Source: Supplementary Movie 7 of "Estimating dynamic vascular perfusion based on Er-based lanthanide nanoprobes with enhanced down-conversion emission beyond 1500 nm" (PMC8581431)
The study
The authors make lanthanide nanoparticles (Er-DCNPs) that are excited at 808 nm and emit near 1530 nm (NIR-IIb window), inject them into living mice, and test whether they can be used to image vessels and blood flow in models of peripheral artery disease.

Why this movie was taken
It belongs to the hindlimb ischaemia experiments. The femoral artery and vein of a mouse were closed with a haemostatic clip, here for 1.5 h (a companion movie uses 40 min); the probe was injected intravenously and the clip was then removed. Single greyscale view of the hindlimb, 640 × 512 pixels, InGaAs camera; brightness reports probe emission, and the probe circulates in the blood. Exposure 300 ms per image; the frame interval, spatial scale and the frame at which the clip came off are not given. No clock or labels in the frames; many frames are duplicates. The movie was identified from its file number and the text.

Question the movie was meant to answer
After the clip is removed, does the probe signal in the limb vessels change, and if so when, where and how fast?

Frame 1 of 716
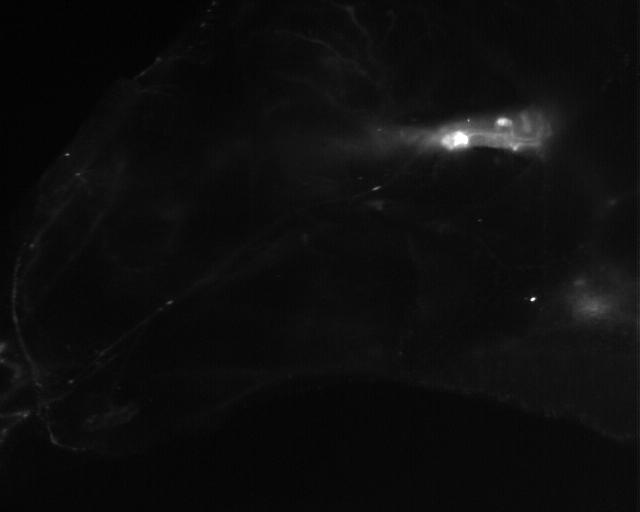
The mouse hindlimb is fed mainly by the femoral artery, which branches into smaller arteries and muscle capillaries; blood returns through veins running alongside and leaves by the femoral vein. Closing both trunks blocks inflow and drainage together, leaving the muscle dependent on collateral routes through the thigh muscles (PMC3875518). Because Er-DCNPs travel in plasma, their emission reports where labelled blood has arrived, though not oxygenation or, in a single frame, flow. Removing the clip tests whether the vascular bed refills after 1.5 h. In the heart, spasm, swollen endothelium and trapped blood cells can obstruct reperfusion even when the main artery reopens (PMC12295318); muscle may behave similarly.

The limb now appears poorly filled. Long, thin vessels converging toward what is probably the ankle carry only weak, beaded signal, and most of the muscle between them is near background. Some probe has probably reached them through collaterals or a partly reopened trunk, with the beads perhaps marking uneven or stagnant filling, although autofluorescence or skin debris could contribute. The strong, sharply bounded patch probably lies at the exposed femoral vessels, where probe may have pooled or leaked. No dark clip body crosses the vessels, as one plainly does in another hindlimb movie of this study, so the clip is probably already off or outside the view; one frame cannot prove it, and this serves as the baseline.

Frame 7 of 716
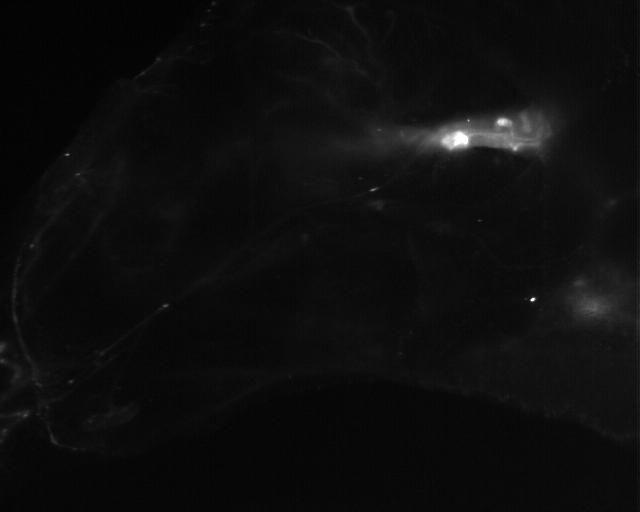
Blood in the long vessel running from the clip site toward the probable ankle may be creeping rather than fully still. Two of its bright beads shift slightly but progressively toward the ankle along the vessel's course, while the spots and blurred tissue beside them stay put. That makes simple limb movement unlikely and favours labelled blood inside the lumen, at least for these two beads; the fixed ones could still be trapped probe or skin debris, as noted earlier. Movement away from the trunk would fit a femoral branch such as the saphenous artery, fed by weak residual or collateral pressure, though a small backward drift in a vein, or a glint moving on a pulsing vessel wall, is also possible.

The limb has not reperfused: the muscle stays dark, no new branches fill, and the strong patch near the clip is unchanged. Whether the clip is still on remains unknown.

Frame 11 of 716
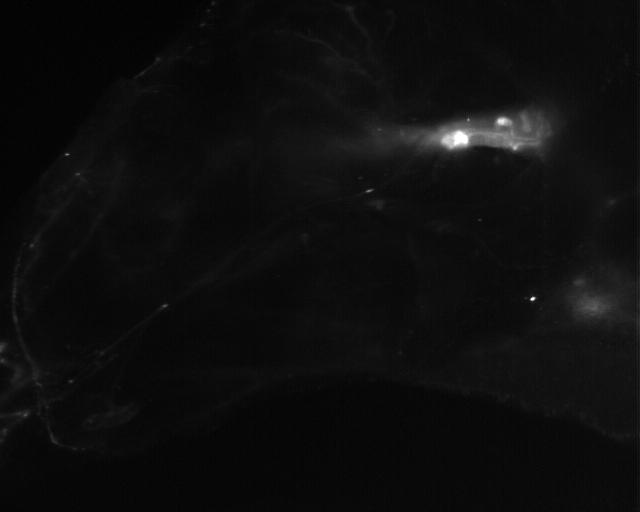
Blood in the long vessel leaving the clip site still creeps toward the ankle, with no sign of reperfusion. The bead nearest the clip moves further along the vessel's course, and the bead about halfway to the ankle also edges forward, several times less far, while a bright spot near the ankle keeps its place. The whole leg jerked briefly between these frames and then returned, probably with a breath or twitch, so that movement cannot explain the beads' net advance. Labelled material carried slowly in the lumen, perhaps a probe-rich clump or cell aggregate, remains the better reading.

The two beads move in the same direction but at different speeds, so they are not simply riding on shifting tissue; one may be brushing the wall or sitting in a slower part of the stream. The spot near the ankle could be lodged material or lie outside the stream. No branch has newly filled, the muscle remains dark and the clip-site signal is steady, which fits very low driving pressure.

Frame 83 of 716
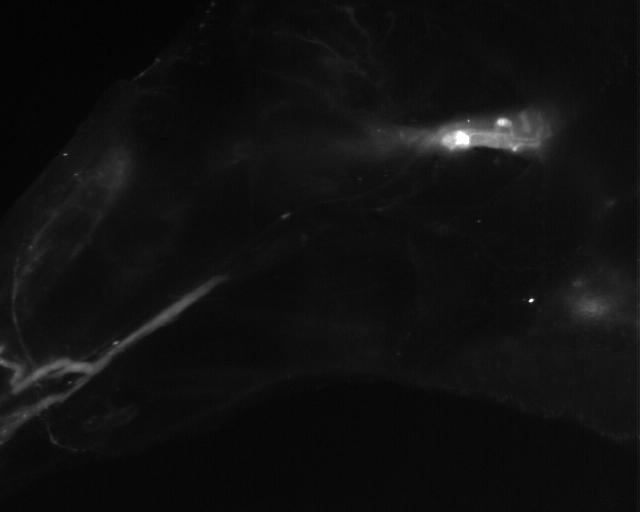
Labelled blood has crossed the foot's circulation and is now returning up the leg, probably in the saphenous vein. The upper of two ankle tributaries fills first, from about frame 39. Once its blood reaches the junction, a wide column advances toward the clip site, against the direction of the beads, and labelled blood also runs backward down the lower tributary toward the foot. That backward filling suggests the upper tributary carries the higher pressure and that no competent valve, or little oncoming flow, opposes it. Calibre, converging branches and foot-to-thigh filling suggest a vein. Both beads move toward the ankle in a thinner line beside it, strengthening the case for a paired artery.

The column advances quickly at first, then slows steeply. The halfway bead stalls, and the other bead slows sharply before moving again near the end, so inflow is faltering rather than stopping. In the vein segment nearer the clip, a faint compact patch smears out toward the clip as the column surges, which fits blood being pushed out that way. A tissue patch above the ankle brightens clearly, but most muscle stays dark: perfusion is partial.

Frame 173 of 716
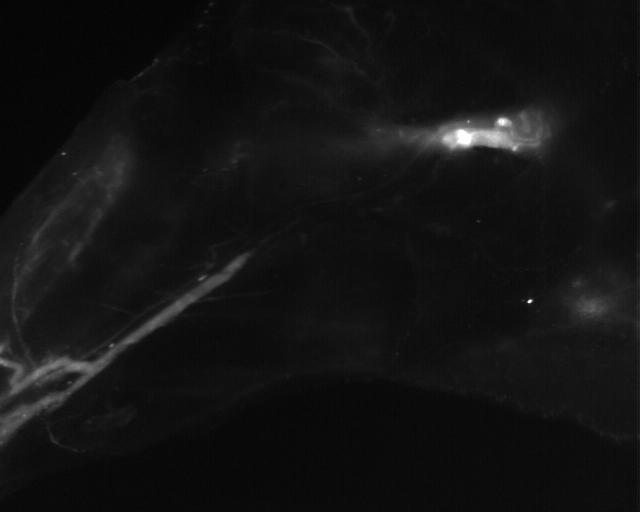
Arterial inflow is recovering without an equal gain in venous return. The bead farther from the ankle travels down the thin line beside the vein, slow at first and then about twice as fast or more, passing the vein's filling front; at least two fainter beads follow it down the same line from the clip end. The bead nearer the ankle barely moves, so it is probably lodged against the wall or in a side branch, since the stream upstream of it clearly flows.

In the vein, labelled blood creeps toward the thigh, covering only about a third of the travelling bead's distance. A straight side branch on the side away from the artery fills outward from the vein, probably because a pressurised vein with a resistant outlet pushes blood back into its tributaries, though an artery-fed branch would also fill outward. Such losses, together with a wide lumen, would slow the front. In the lower ankle tributary faint streaks still drift backward, toward the foot.

Other fine branches become visible along the vein, and tissue above the ankle brightens, especially at its edges, so probe is reaching some small vessels. Most muscle stays dark. The clip-site signal brightens in its middle stretch, possibly from filling or pooling.

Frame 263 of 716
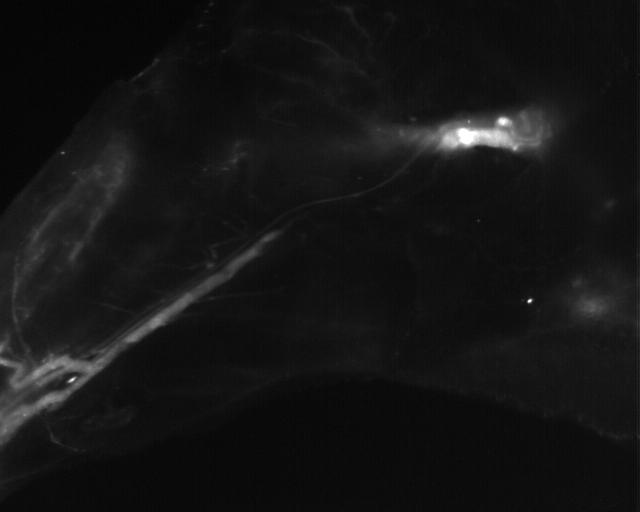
Labelled plasma is now entering the probable saphenous artery from the clip end. The thin, winding line from there to the vein brightens mostly between about frames 190 and 240 and becomes traceable beside the vein down the leg. A patch of brighter plasma then runs toward the ankle several times faster than the travelling bead had moved. This suggests that the inflow route is opening or dilating. The vein filled before this artery brightened, so the first probe in the foot may have arrived through collaterals, or through this artery at too low a concentration to show.

The travelling bead slows as it reaches the stationary one and stops there. Just as the fast arterial run arrives, a single brighter spot moves on toward the ankle and within about ten frames lodges between the ankle tributaries, where a fainter spot had sat since the start. The near bead was therefore probably stuck in the same lumen, the two probably clumped and were pushed free, and the artery has a second catching point downstream; simple overlap is possible.

Venous blood still creeps thighward and its column becomes streaky, probably from poorly mixed streams. In the lower ankle tributary the backward drift gives way to drainage toward the thigh, fitting stronger foot perfusion. Most muscle remains dark: conduit vessels are recovering ahead of visible tissue filling.

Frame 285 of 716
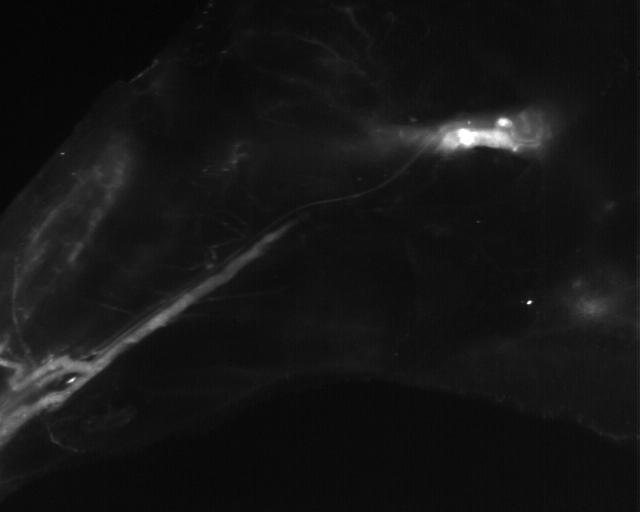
Labelled blood is still draining slowly up the probable saphenous vein, so some blood continues to pass through the foot, but the limb has not entered a phase of rapid refilling. Streaks inside the column drift thighward, and both ankle tributaries now drain toward the junction. The vein's filling front creeps a short way further toward the clip site, and its leading end is narrow and faint rather than blunt. That taper probably reflects faster flow in part of the lumen, or dilution by unlabelled blood; the vein beyond it remains unfilled. Continued drainage argues against complete venous stasis, although blood could also be displaced into a compliant vein or leave through side branches.

The thin arterial line remains continuous from the clip end, but it is evenly labelled and no bead travels along it now, so its flow cannot be judged. The freed clump stays lodged between the ankle tributaries. Muscle and clip-site signals show no clear gain, so tissue reperfusion still lags.

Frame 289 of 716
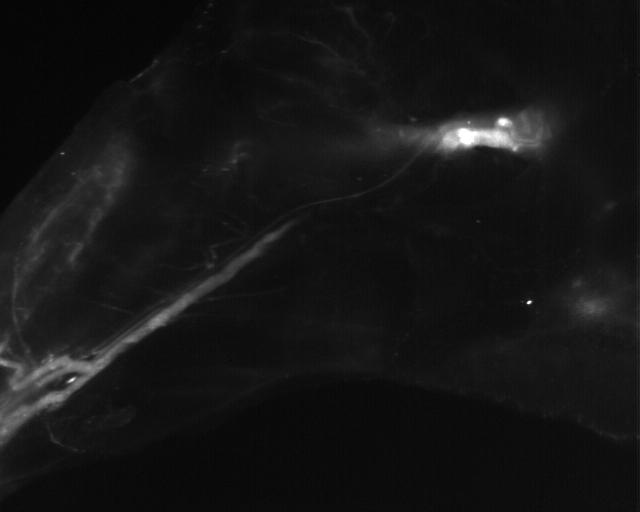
The limb's circulation barely changes over this short interval. The vein's tapered filling front stays where it was within the uncertainty of the image, the bright spot between the ankle tributaries remains lodged, and the thin arterial line and clip-site signal keep their strength. Faint streaks within the venous column, followed across the neighbouring frames, keep drifting thighward at the same slow pace, so the still front does not mean stasis.

The one event is mechanical: the animal makes a brief movement, probably a breath or twitch. A bright point on the trunk side of the thigh smears and shifts, the artery blurs for a moment, and both then return to their earlier appearance. The brief fading of the artery therefore reflects motion during the exposure, not a loss of inflow. No new branch or muscle territory fills, so there is still no sign of the abrupt surge that a freely reopened femoral artery might produce.

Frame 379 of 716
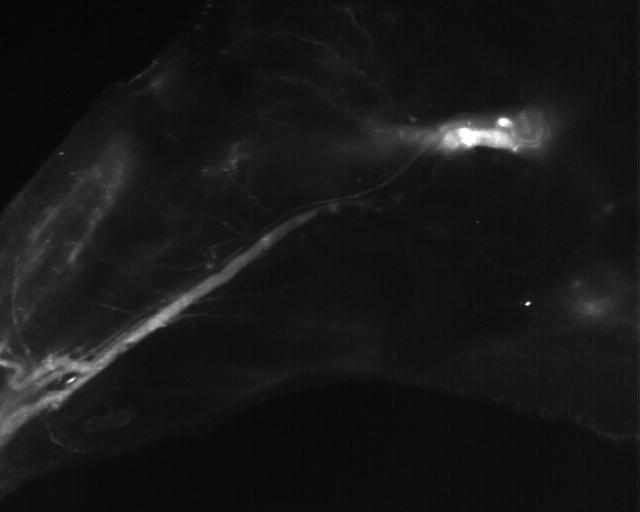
Blood flow through the leg quickens in this interval, in artery and vein together. From about frame 310, fresh beads and brighter patches of plasma stream down the thin artery toward the ankle, and streaks inside the mid-leg vein move toward the thigh at about twice their earlier pace. This shared rise suggests more blood is being driven through the foot, perhaps as inflow resistance falls.

The front does not surge to match. It gains a short distance and reaches the stretch where vein and artery begin to diverge, its formerly tapered end filling out to nearly the full width of the vein. Streaks slow down as they approach it although the vein is no wider there, so some blood probably leaves through side branches, with high resistance ahead. Faint, patchy signal appears beyond the front from about frame 325, away from the thin artery; it probably marks diluted blood in the next segment of vein or a side branch. Drainage is therefore restricted but not completely blocked.

The bright spot between the ankle tributaries stays lodged. Thigh branches near the clip become somewhat clearer, suggesting gradual filling. Tissue patches above the ankle, in mid-limb and at the limb's edge gain signal, but most muscle remains dark and the clip-site signal is little changed.

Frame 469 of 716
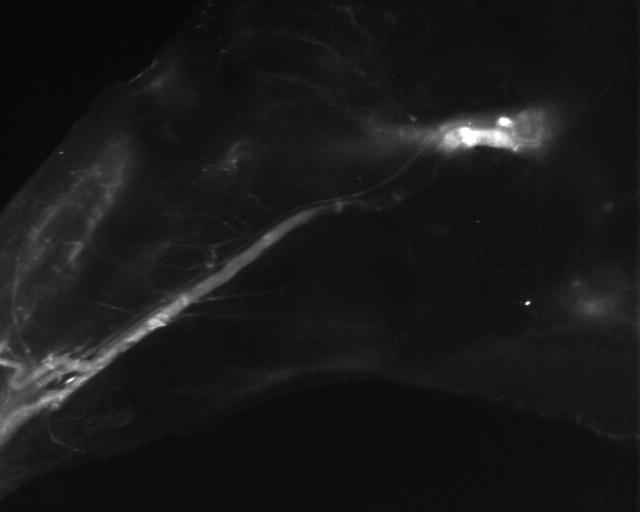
Labelled blood still drains toward the thigh, easing back from its faster spell, and side branches of the vein are filling. A curved branch on the muscle side becomes traceable early in the interval, and a second, brighter wave of probe starts outward along a straight branch on the opposite side, beginning at the vein. That outward direction suggests backflow from a pressurised vein into its tributaries, at least in this branch, rather than probe arriving through local capillaries; the curved branch could be filled either way.

The vein's front gains only a short distance, and the patchy segment beyond it brightens a little. Within the column, a brighter stretch nearer the ankle gives way fairly abruptly to dimmer blood at a fixed place. Entry of less-labelled blood could do this, but so could a change in the vein's depth. The bright spots that stay fixed along the vein could mark valve pockets or junctions holding slower blood, but no valve is resolved.

Beads and patches keep moving down the artery toward the ankle, though its brightness changes little. The bright spot between the ankle tributaries stays lodged and most muscle remains dark.

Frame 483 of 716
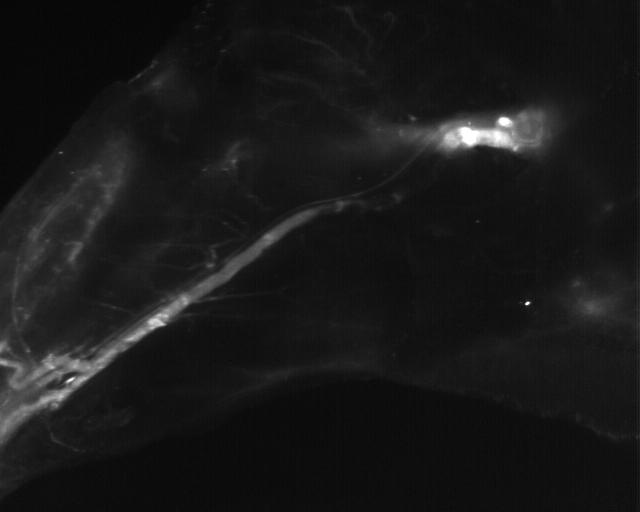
The limb's circulation holds steady over this short interval, with blood still moving through filled vessels rather than standing still. Streaks inside the mid-leg vein drift a little way toward the thigh, and a faint bead in the artery moves a short distance toward the ankle. The vein's filling front and the patchy segment beyond it hardly shift, the side branches recruited earlier keep their signal, and the bright spot between the ankle tributaries remains lodged. Small changes in sharpness around the artery and clip site are no larger than the variation between neighbouring frames, so they do not indicate a change in inflow.

Moving blood behind a nearly fixed front fits side branches accepting part of the flow, or dilution hiding what passes on. The steadiness argues against a sudden pressure gain during this interval, which would probably drive the front forward or free the lodged spot. Most muscle remains dark.

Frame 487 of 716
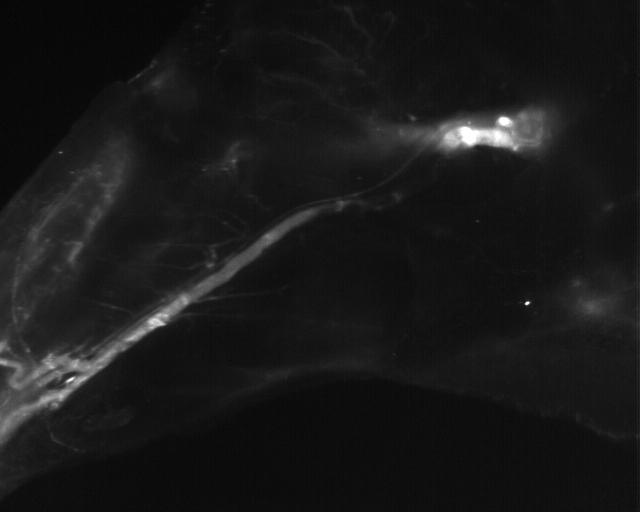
The limb's blood supply does not measurably change over this short interval. The vein's filling front, the patchy segment beyond it and the lodged spot between the ankle tributaries all hold their positions, and no new branch or muscle territory fills.

The animal makes one brief movement, probably a breath or twitch: the clip region and the bright points on the trunk side of the thigh shift together and return, while the artery blurs and then recovers. The shared displacement points to tissue motion rather than a pulse of inflow. The artery's restored, unchanged signal shows that its labelled blood persists; four frames are too few to time its flow, although the same faint bead can be followed down it across the jerk.

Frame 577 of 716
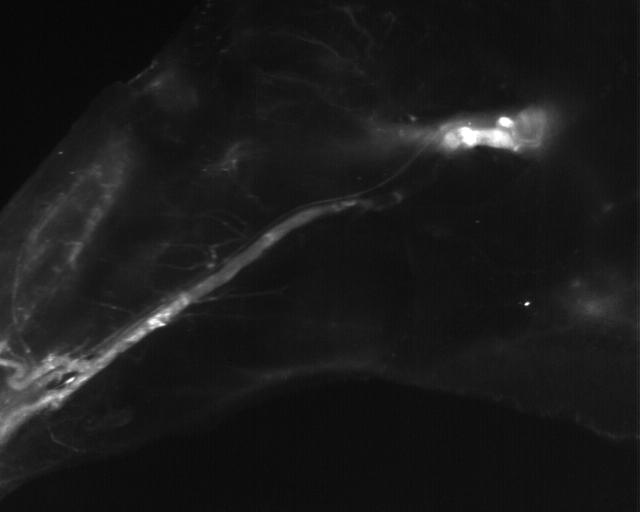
Labelled blood still moves up the probable saphenous vein, and its front now reaches the point where the hooked segment begins. The bright block at the front stretches forward and the dimmer gap behind it starts to close, giving an advance similar to that of the previous long interval. Faint streaks pass on into the hooked segment, which follows a course separate from the artery. That supports reading it as the next stretch of vein or a joining branch that carries some of the blood onward. Streaks in mid-leg move slightly more slowly than before.

Among the side branches, the brighter wave in the straight branch away from the artery travels out to its tip, again away from the vein, so backflow probably fills it. The curved branch, a loop joining the vein, holds its signal. Near the ankle the column stays mottled around fixed bright patches, which fits slow, incompletely mixed blood.

The spot between the ankle tributaries remains lodged. The artery brightens little, but beads and patches still travel down it. The tissue patch at the limb's edge and the trunk end of the clip-site signal gain steadily, while most muscle stays dark. Inflow and conduit drainage persist without tissue-wide refilling.

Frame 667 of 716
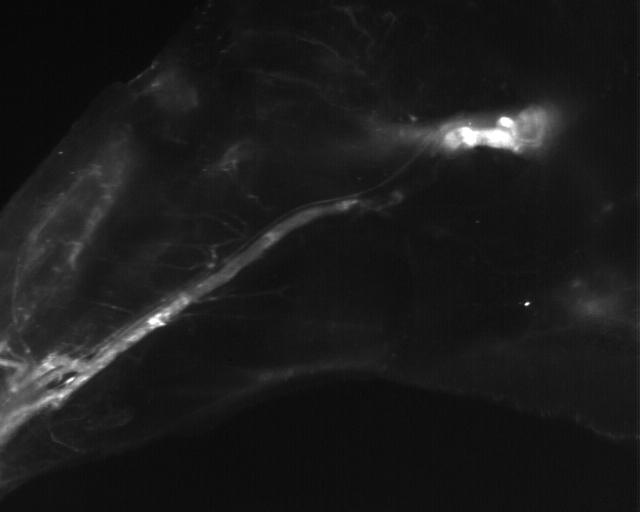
The front in the probable saphenous vein has stopped, but blood behind it has not. Streaks in the column still drift thighward, now at roughly half their pace early in the previous interval and slower still near the front, and patches of plasma continue down the artery toward the ankle. The vein's filled column ends about where it did, at the start of the hooked segment, which brightens gradually and shows a faint offshoot. Blood is probably leaking forward into that segment and side branches; the continued lack of filling toward the clip fits high outflow resistance, or dilution by unlabelled blood.

Near the ankle, the curled part of the upper tributary loses some of its bright outline and the joined column looks more streaked. Less-labelled blood is probably washing in from the foot, though a slight focus change could contribute. The spot between the tributaries remains lodged.

The tissue patch at the limb's edge gains the most, and the trunk end of the clip-site signal keeps brightening, which could be filling, pooling or leakage. The side branches along the vein have levelled off, the artery brightens only slightly and most muscle stays dark, so there is no tissue-wide surge.

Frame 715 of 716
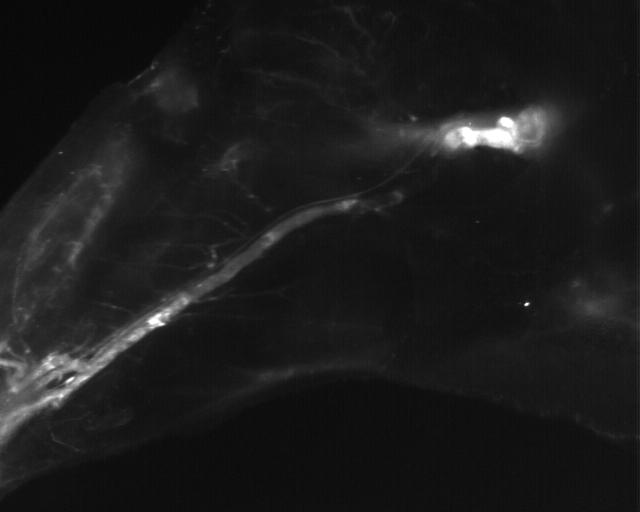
Small tissue patches are still gaining probe while the main drainage route creeps behind a fixed front. A fine, beaded vessel between the faint tissue patch in mid-limb and the artery and vein brightens; part of it was already visible as a short line, and now its link to the patch is easier to follow. It is probably a venule carrying labelled blood out of that patch, or a small collateral, and its link to the larger vessels is not resolved. The patch at the limb's edge also brightens, continuing its steady rise and supporting slow filling through minor routes.

The vein's column and the hooked segment beyond it end where they did, and the spot between the ankle tributaries remains lodged. Streaks in the column still move thighward, at the slowest pace yet, and faint patterns in the artery still move toward the ankle, so this is restricted flow with high outflow resistance rather than stasis.

The movie thus closes with partial recovery: early venous filling from the foot, later arterial brightening, a spell of faster flow, then slowing drainage with gradual filling of side branches and tissue patches. Most muscle stays dark, which could reflect microvascular obstruction after 1.5 h or a still-restricted trunk; without a visible release, these cannot be separated.

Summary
The femoral artery feeds the hindlimb and the femoral vein drains it; with both clipped, blood must use collaterals. The probe travels in plasma, so its signal shows where labelled blood has arrived. At frame 1 the limb is poorly filled and beads creep toward the ankle, probably in the saphenous artery. By frame 83 labelled blood from the foot fills the upper ankle tributary, then a wide vessel, probably the saphenous vein, upward, and the lower tributary backward from their junction. The artery brightens mainly between 190 and 240; as fast-moving plasma runs down it, two clumped beads break free and lodge near the ankle by 257, and the lower tributary turns to normal drainage. From about 310 flow quickens in both vessels: streaks in mid-leg vein move about twice as fast as before, then decline from about 430 to the slowest pace at the end. The venous front creeps from 83 to about 577, then stops, while side branches, at least one of them filling outward from the vein, and tissue patches gain probe. Most muscle stays dark.

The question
Partly. Probe signal in the limb vessels does change: the vein fills from foot to thigh, fastest between frames 55 and 83; the artery brightens between 190 and 240; side branches appear from about 85; and tissue patches rise throughout, that above the ankle mainly before 173 and that at the limb's edge steadily from then on. The front advances at around a tenth of its early pace between 83 and 577 and then halts, yet blood keeps moving in both artery and vein to the end. Frames 1, 83, 263, 379, 577 and 715 show this sequence. Release itself is not seen. In another hindlimb movie of this study a dark clip crosses the thigh in the first frame and is gone in the next; none is visible here, so recording probably starts after removal, but the delay is unknown. No frame interval or scale is given; if each distinct image took its full 300 ms exposure, the movie spans at least about 107 s, so only relative speeds are available. Dark muscle suggests incomplete recovery, but does not prove failed tissue perfusion.

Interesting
1. Labelled blood returns up the vein before the artery visibly brightens, although beads already move in the artery. Collaterals may supply the foot first, or the thin artery may carry too little probe to detect. I am fairly sure of the order, unsure of the cause. Test: record the release time, image both vessels at higher magnification, and repeat with collaterals tied.

2. Venous blood keeps moving behind a front that stops, streaks slow toward it without the vein widening, and one side branch fills outward from the vein. Outflow is probably obstructed by clot, spasm or clip injury, so blood backs into tributaries; unlabelled blood could also hide onward flow. The motion and the outward filling are clear, the cause is not. Test: Doppler flow measurement, a second probe bolus, and histology for thrombus.

3. Bright beads travel, stall, apparently merge and lodge near the ankle, where a fainter spot already sat. They could be microthrombi, leukocyte aggregates or clumped nanoparticles. I am confident of movement and lodging, less so of merging, and not of identity. Test: label platelets and leukocytes, compare heparin-treated and unclipped mice, and check probe aggregation in plasma.

